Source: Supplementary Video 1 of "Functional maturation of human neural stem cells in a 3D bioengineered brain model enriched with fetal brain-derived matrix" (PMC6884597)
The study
The authors grow human induced neural stem cells (hiNSCs, directly reprogrammed from neonatal foreskin fibroblasts) in ring-shaped porous silk scaffolds filled with collagen I gel, with or without decellularized pig brain extracellular matrix (ECM) from fetal or adult brain, and study how the cells differentiate over months.

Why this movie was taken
It is one of six calcium recordings, covering three gel conditions (fetal ECM, adult ECM, collagen I alone) at 3 and 7 months. This one is a fetal ECM construct at 7 months. Cells are loaded with Fluo-4, a dye that brightens when calcium rises; it is not specific to a cell type. Single greyscale panel, Keyence BZ-X700 microscope, 37 °C, no stimulus described. Recorded at 20 frames per s and shown at 50 frames per s for 500 frames, so about 25 s of real time at 2.5 times speed; some frames in the file appear repeated. No clock or scale bar is visible.

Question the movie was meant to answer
Does the calcium signal of individual cells change over time without stimulation, and if so, in which cells and with what timing relative to each other?

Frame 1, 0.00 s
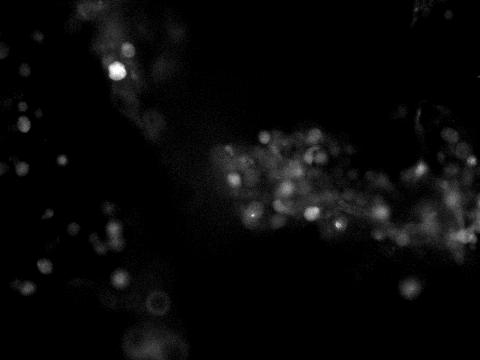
These are the descendants of human neural stem cells after seven months in a collagen gel carrying fetal brain matrix, held in porous silk. By this age such cultures usually mix neurons and astrocytes, and Fluo-4 loads both. At rest, cells keep cytosolic calcium near 100 nM by pumping it out or into the endoplasmic reticulum. Neurons that fire admit calcium through voltage-gated channels, with a fast rise and a decay over a second or so; astrocytes and progenitors more often release it from stores through IP3 receptors, over several seconds. With no stimulus, any rise here would have to arise within the culture, and its timing between cells would suggest whether they are coupled.

The living cells are gathered into a crowded, multilayered strand, probably along scaffold walls or remodelled gel, with scattered single cells beside it. Most are rounded somata, and few neurites can be resolved, although thin processes could be too dim or out of focus. Somata differ widely in brightness, but one frame cannot separate high calcium from heavier dye loading, focal depth or a failing cell. Two cells at the strand's lower edge hold intense internal spots, possibly dye trapped in organelles. This frame is therefore the baseline; activity is not yet shown.

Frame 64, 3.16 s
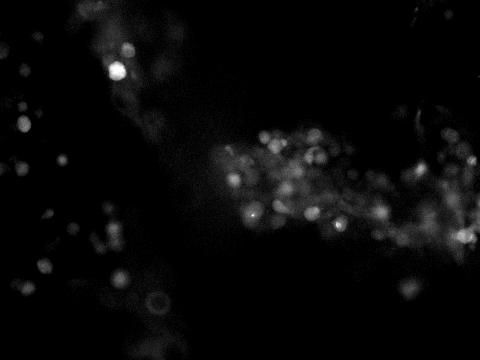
Many cells are already cycling calcium on their own, each at its own pace. The bright soma on the strand's lower edge rises about every 0.6 s, within a frame or two each time, and loses most of each load before the next. The cell at the strand's far right end repeats every 0.7 to 0.8 s, and two isolated somata far to the left every 0.7 to 1 s. Abrupt entry followed by slower pumping, repeated this evenly, fits spikes or short bursts opening voltage-gated channels, so these are probably neurons.

A soma on the strand's upper edge, quiet until then, switches on at 0.7 s and fires again at 1.5, 2.4 and 3.3 s, before each load clears. Its baseline therefore climbs. A smaller body touching it does not jump but fills gradually over about 2 s, as a process or coupled neighbour might.

The lower-edge cell with the right-hand internal spot flares once across its whole body at 2.5 s and is nearly back by 3.1 s; the spot outlasts the transient, supporting trapped dye. Most other somata hold steady, so brightness alone does not mark activity.

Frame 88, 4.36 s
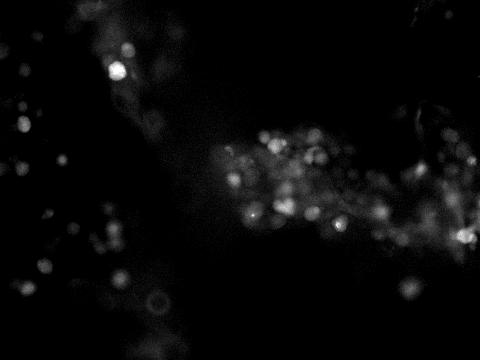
Another cell on the strand's lower edge joins the active set. A soma pressed against a steadier neighbour, quiet until now, brightens about fourfold between 3.41 and 3.51 s and then fades slowly, still more than twice its resting level at 4.36 s. The right-hand cell with the internal spot flares again at 3.8 s, 1.3 s after its last flare, and is largely back down by 4.36 s. Such rises, followed by slower declines, fit bursts of firing with pumps then clearing the calcium, which strengthens the case for neurons, though cell type is untested here.

The soma between these two keeps its 0.55 s rhythm. It fires strongly at 3.46 s, together with its neighbour's first rise, and again at 4.0 s, just after the spot cell. One coincidence cannot show that it triggers either of them. The upper-edge soma fires again at 4.16 s, so its sustained elevation is built from repeated loads rather than one long release. The touching part of the steadier neighbour starts to climb gradually instead of flashing. Most other somata remain unchanged.

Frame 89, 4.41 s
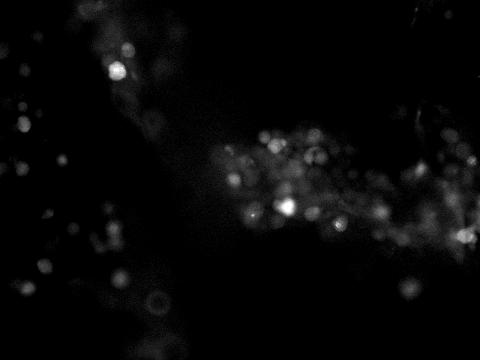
The soma pressed against its steadier neighbour on the strand's lower edge fires calcium up a second time, about 0.9 s after its first rise and before it had cleared the first load. Its whole body jumps from partly faded to intensely bright within one 0.05 s frame. That is faster than store release through IP3 receptors usually builds, so this is probably a spike or short burst opening voltage-gated channels, and it makes a neuron more likely here too. Whether it has peaked is not yet clear.

The touching neighbour does not jump with it. It is brighter than before the first rise, however, so calcium may reach it slowly, or it may be a part of the same cell that fills late. The right-hand spot cell continues to fade. These two cells have risen in the order left, right, left, but at unequal gaps of about 0.35 and 0.6 s, with the soma between them firing in both gaps or at their edges, so no simple alternation is evident. The upper pair is still raised and its soma is clearing the load it took in at 4.16 s.

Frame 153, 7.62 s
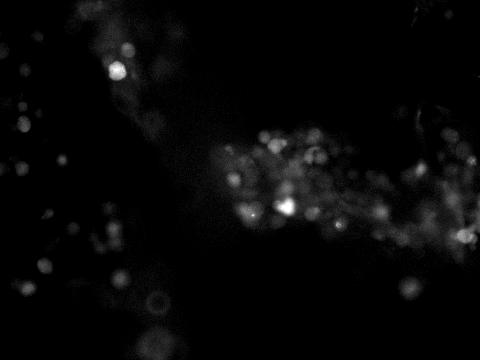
New cells are recruited and at once begin firing calcium in trains. The lower-edge soma pressed against its neighbour repeats at 5.4, 6.5 and 7.4 s, about once a second, and each load arrives before the last is cleared, so its baseline stays high. A small soma beside the upper pair switches on at 4.9 s, the cell against the left-hand spot-bearing soma at 5.5 s, the cell above that at 5.7 s, and a deeper, out-of-focus soma at 6.5 s. All jump abruptly, decay over several tenths of a second and fire again, a neuron-like pattern.

The cell against the spot-bearing soma and the one above it rise together again at 6.3 to 6.4 and 7.3 s. The soma to the right of the active lower-edge cell, still repeating every 0.5 to 0.6 s, fires within about 0.2 s of each of these. That could mean shared input, though so fast a rhythm will often coincide by chance.

The right-hand spot cell falls silent. Slower events occur away from the strand: an isolated soma far to the left builds from 6.6 s to a peak near 7.2 s, which leaves room for store release, and a deep, out-of-focus cell brightens from about 7.4 s.

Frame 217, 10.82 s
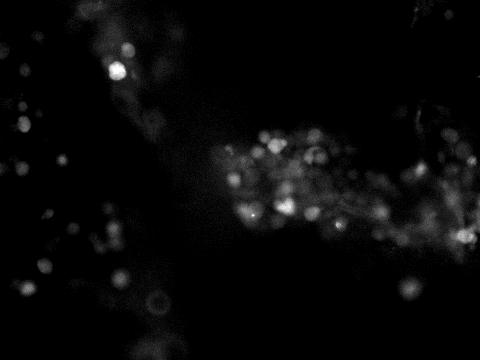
Several cells in the strand fire calcium in regular trains, some of them together. The lower-edge soma pressed against its neighbour rises at 8.3, 9.3 and 10.3 s, keeping a rhythm of about 1 s; pumps clear part of each load before the next, as expected of a neuron firing repeated spikes or bursts.

The soma to its right is faster, at 7.7, 8.2, 9.0, 9.6 and 10.3 s, and coincides with it only sometimes. The cell against the left-hand spot-bearing soma rises at 8.0, 8.9, 9.8 and 10.4 s, and the cell above that rises with it to within 0.1 s. Each of these rises falls within 0.2 s of one in that faster soma, several cell widths away, so these three may share input. The deeper soma fires at 7.8, 8.5 and 10.1 s.

The upper-edge soma of the raised pair also fires every 0.6 to 0.8 s, so its elevation is repeated loading, not blocked clearance. In contrast, a cell beside the brightest soma, outside the strand, rises by about 15% over half a second, holds for nearly 1 s and begins to fall, which fits store release better. The distant deep cell fades by 8.2 s and brightens again at 9.3 s.

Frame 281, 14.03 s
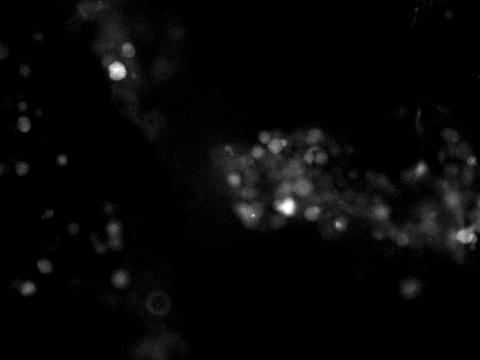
The firing cells change pace, and three of them now run together. The soma to the right of the active lower-edge cell slows from rises about 0.5 s apart to 0.7 to 0.8 s, at 12.1, 12.9 and 13.6 s. The cell against the left-hand spot-bearing soma fires at 12.0, 12.9 and 13.7 s, and the cell above that at 11.9, 13.0 and 13.7 s. Matching intervals in separated somata point to shared or synaptic drive, although two similar intrinsic rhythms could also stay together for so few cycles.

The active lower-edge soma keeps a different timetable, at 12.3, 13.1 and 14.0 s, so it is neither locked to that group nor in strict alternation with it. Between about 11.2 and 12 s almost every cell appears to fire and decay faster at once, which suggests skipped images rather than a change in physiology.

The deeper soma fires at 11.3, 11.7 and 13.0 s, each time clearing within about a second. A soma just above the active lower-edge cell switches on at 13.5 s and fires again by 14.0 s. The out-of-focus cell below the strand repeats about every half second, and the upper-edge soma every 0.4 to 0.7 s.

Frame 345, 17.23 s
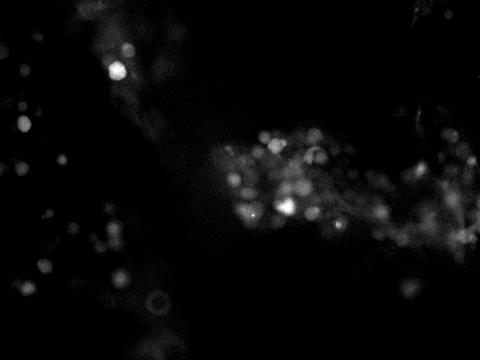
The group of three cells keeps firing calcium in step, while the active lower-edge soma runs separately. The soma to the right of that cell rises at 14.4, 15.2, 15.9 and 16.8 s, and the cell against the left-hand spot-bearing soma at 14.5, 15.2, 16.0 and 16.8 s, within 0.1 s each time. The cell above the latter rises at 14.5, 15.3, 16.1 and 17.1 s. Staying together across several cell widths makes a shared or synaptic drive more likely, though neither synapses nor junctions are visible.

The active lower-edge soma fires at 15.3, 16.1 and 16.9 s, close to the group here, but its timing drifts against theirs over longer stretches, which neither inhibition in strict alternation nor a fixed excitatory link explains.

The soma just above the active lower-edge cell, recently recruited, now fires every 0.4 to 0.8 s. The far-right cell and an isolated soma far to the left keep cycling about every 0.7 to 1 s. That lone soma has no visible close contact, so packing is not required for the rhythm, though unseen processes could reach it. The upper-edge soma still fires every 0.5 to 0.7 s on its raised baseline.

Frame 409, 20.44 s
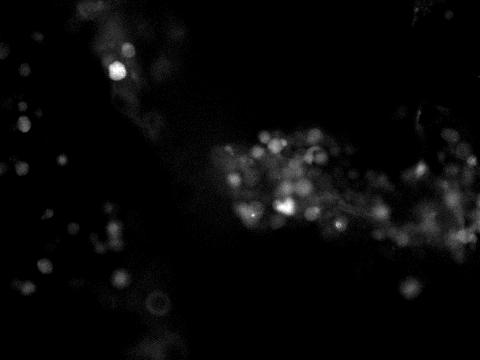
The active cells stay rhythmic, at short intervals of under a second. The soma to the right of the active lower-edge cell rises at 17.7, 18.5, 19.1 and 20.0 s, and the cell against the left-hand spot-bearing soma at 17.7, 18.4, 19.0, 19.5 and 20.0 s. The two stay within 0.1 s except for one extra rise, and both speed up and slow down together, which two independent pacemakers would rarely do. The cell above the spot-bearing soma drops out after its last rise near 17.1 s, so the pair does not need it.

The far-right cell fires at 18.1, 19.0 and 19.7 s, with a lag to this pair that changes from cycle to cycle, so it gives no sign of sharing their drive. The isolated soma far to the left fires at 18.2, 19.1 and 19.9 s and decays between, and the out-of-focus cell below the strand repeats every 0.5 to 0.7 s. Both therefore look like fast, repeated entry rather than slow store release. The active lower-edge soma and the upper-edge soma go on firing before they have cleared each load, so both stay raised.

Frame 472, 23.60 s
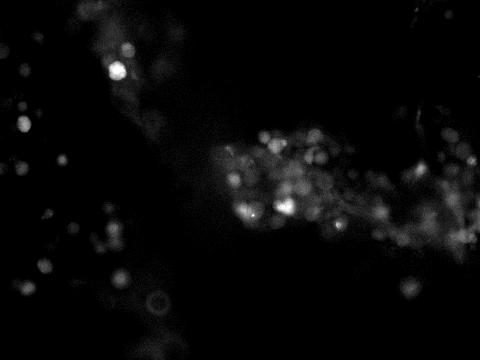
Some trains end while others continue, so rhythmic firing in this culture comes in episodes. The soma to the right of the active lower-edge cell, regular until 20.0 s, pauses, fires at 21.4 and 22.2 s, and then decays to its lowest level so far without firing again. The small soma beside the upper pair also stops after about 22.2 s. The cell against the left-hand spot-bearing soma shares the pause, firing at 21.3 s, but goes on alone at 22.5, 23.0 and 23.5 s. If the two share a drive, that drive no longer brings the first one to threshold, or the first has become less excitable; the movie cannot tell which.

The far-right cell keeps its own interval of about 0.8 s, at 20.5, 21.3, 22.0 and 22.8 s, regardless of that pause, so it is not following. The deeper soma, quiet since 19.0 s, fires at 21.6 s and again near 23.6 s.

Away from the strand, a lone soma that had been almost flat brightens threefold within about 0.2 s at 21.7 s, then decays over some 1.5 s, a single neuron-like transient. Another isolated soma farther left continues its train. The upper-edge and active lower-edge somata still fire repeatedly.

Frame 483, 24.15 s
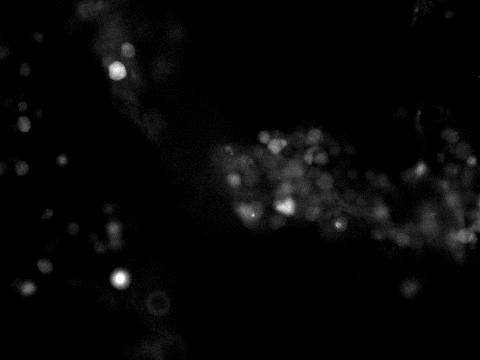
An isolated cell away from the strand now loads calcium quickly without any stimulus. This soma, well to the lower left of the strand and flat since the start, begins to rise at 24.05 s and is more than three times its resting level by 24.15 s. So fast a rise fits voltage-gated entry during a spike burst, so it is probably a neuron, although its decay is not yet seen. No close neighbour rises strongly with it, so its own excitability is enough to explain it; input through unseen processes remains possible.

Other cells follow their own courses. The soma to the right of the active lower-edge cell and the small soma beside the upper pair stay silent. The soma just above the active lower-edge cell, which had fired in a train, stops and sinks back to near its resting level. The far-right cell fires near 23.7 s and decays, the deeper soma fires again at about 24.0 s, and the isolated soma far to the left fires at 23.8 s, so stopping is a matter of individual cells rather than a failure of the whole culture. The active lower-edge and upper-edge somata keep firing on a raised baseline.

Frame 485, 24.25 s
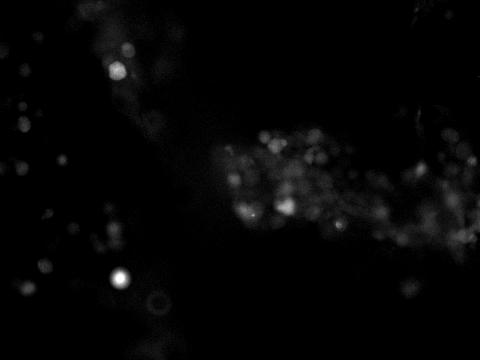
The isolated soma to the lower left of the strand is still taking in calcium. It is now the brightest cell and the image brightness is scaled to its peak, so it looks no brighter than at 24.15 s; relative to the cells around it, its signal has risen by roughly another third. The rise is therefore not over, and no decay has started. Continued entry over 0.2 s fits a burst of spikes or a sustained depolarisation better than a single spike, with pumping still too slow to matter. The cells nearest to it still do not rise, so there is no sign of calcium spreading from it.

Elsewhere nothing large switches on. The far-right cell keeps fading from its last transient, while the lower-edge cell and the upper pair stay elevated. Almost all other cells and the haze around them dim together by the same proportion, which comes from the image scaling and is not synchronous calcium clearance.

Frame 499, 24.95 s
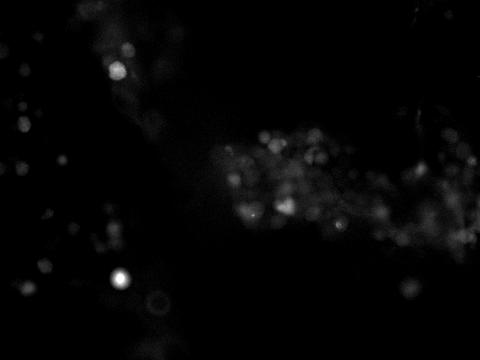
Cells inside and outside the strand keep firing calcium separately up to the end of the recording. The isolated lower-left soma climbs more slowly to a peak near 24.65 s, about five times its resting level, and has lost less than a tenth of that by 24.95 s. A rise lasting half a second and so slow a decline differ from the sawtooth of the other cells. Prolonged depolarisation, a long burst, or entry followed by store release would all fit, and its neuronal identity remains unproven.

The far-right cell fires at about 24.5 s, some 0.75 s after its last rise, keeping its rhythm. The out-of-focus cell below the strand fires at 24.3 and 24.8 s, the isolated soma far to the left at 24.6 s and another lone soma near it at 24.95 s, so quick, repeated voltage-gated entry is likely in each. The soma to the right of the active lower-edge cell stays silent, as does the one just above that cell.

The lower-edge cell and the upper pair stay raised by repeated firing, and the cell against the left-hand spot-bearing soma is still firing too. Activity at the end is spontaneous and carried by individual cells with separate timing.

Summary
After seven months, cells descended from human neural stem cells fire calcium spontaneously in trains. At least a dozen somata jump within about 0.1 s and decay over several tenths of a second, mostly every 0.4 to 1.1 s. This fits spikes or bursts opening voltage-gated channels, followed by pumping, so these are probably neurons; electrical activity and cell type were not measured. A few slower or single events could involve store release.

Some cells cycle throughout, such as the far-right cell and two isolated far-left somata. Others are recruited: the upper pair at 0.7 s, the active lower-edge soma at 3.5 s, a left-hand group from 5.5 s and a soma above the lower-edge cell at 13.5 s. Some stop: the right-hand spot cell after 3.8 s and the soma to the right of the active lower-edge cell after 22.2 s. The apparently sustained cells fire before clearing each load. An isolated lower-left soma rises from 24.05 s to a peak near 24.65 s. Many cells never clearly change.

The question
The movie answers yes for change over time, in cells inside the strand and away from it. Most have their own timing, but not all. The soma to the right of the active lower-edge cell and the cell against the left-hand spot-bearing soma, several cell widths apart, rose within 0.2 s in 18 of 19 events compared between 5 and 22 s, where about 10 or 11 would be expected by chance. The cell above the latter joined them until 17.1 s. The far-right cell coincided with that soma no more than chance. Shared drive is therefore likely for a small group; its route is unproven. Image brightness is rescaled in every frame and some images seem skipped, so small brightness differences and a few intervals are uncertain. Similar trains appear in the single adult-matrix and collagen-only movies at 7 months, so they are not particular to fetal matrix; I found no such trains in the fetal-matrix movie at 3 months. One field each cannot measure an effect of matrix or age.

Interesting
First, a few cells fire together while their neighbours do not. A shared synaptic input is my guess, with moderate confidence in the timing and low confidence in the cause. Synaptic and junction blockers, applied separately, would test it.

Second, small bodies touching the upper-edge and lower-edge active somata fill over 1 to 3 s without flashing. They may be processes, slow compartments of the same cell or coupled neighbours. Confidence in the slow filling is moderate; dye injection and three-dimensional imaging would identify them.

Third, several trains begin within the first 7 s of recording. Light or dye could contribute: in rat suprachiasmatic neurons, much slower calcium spikes were attributed to Fluo-4 itself (PMC2835761). This is uncertain, since other cells were already firing at the start. Lower light, a genetically encoded indicator, patch recording and tetrodotoxin would separate these causes.

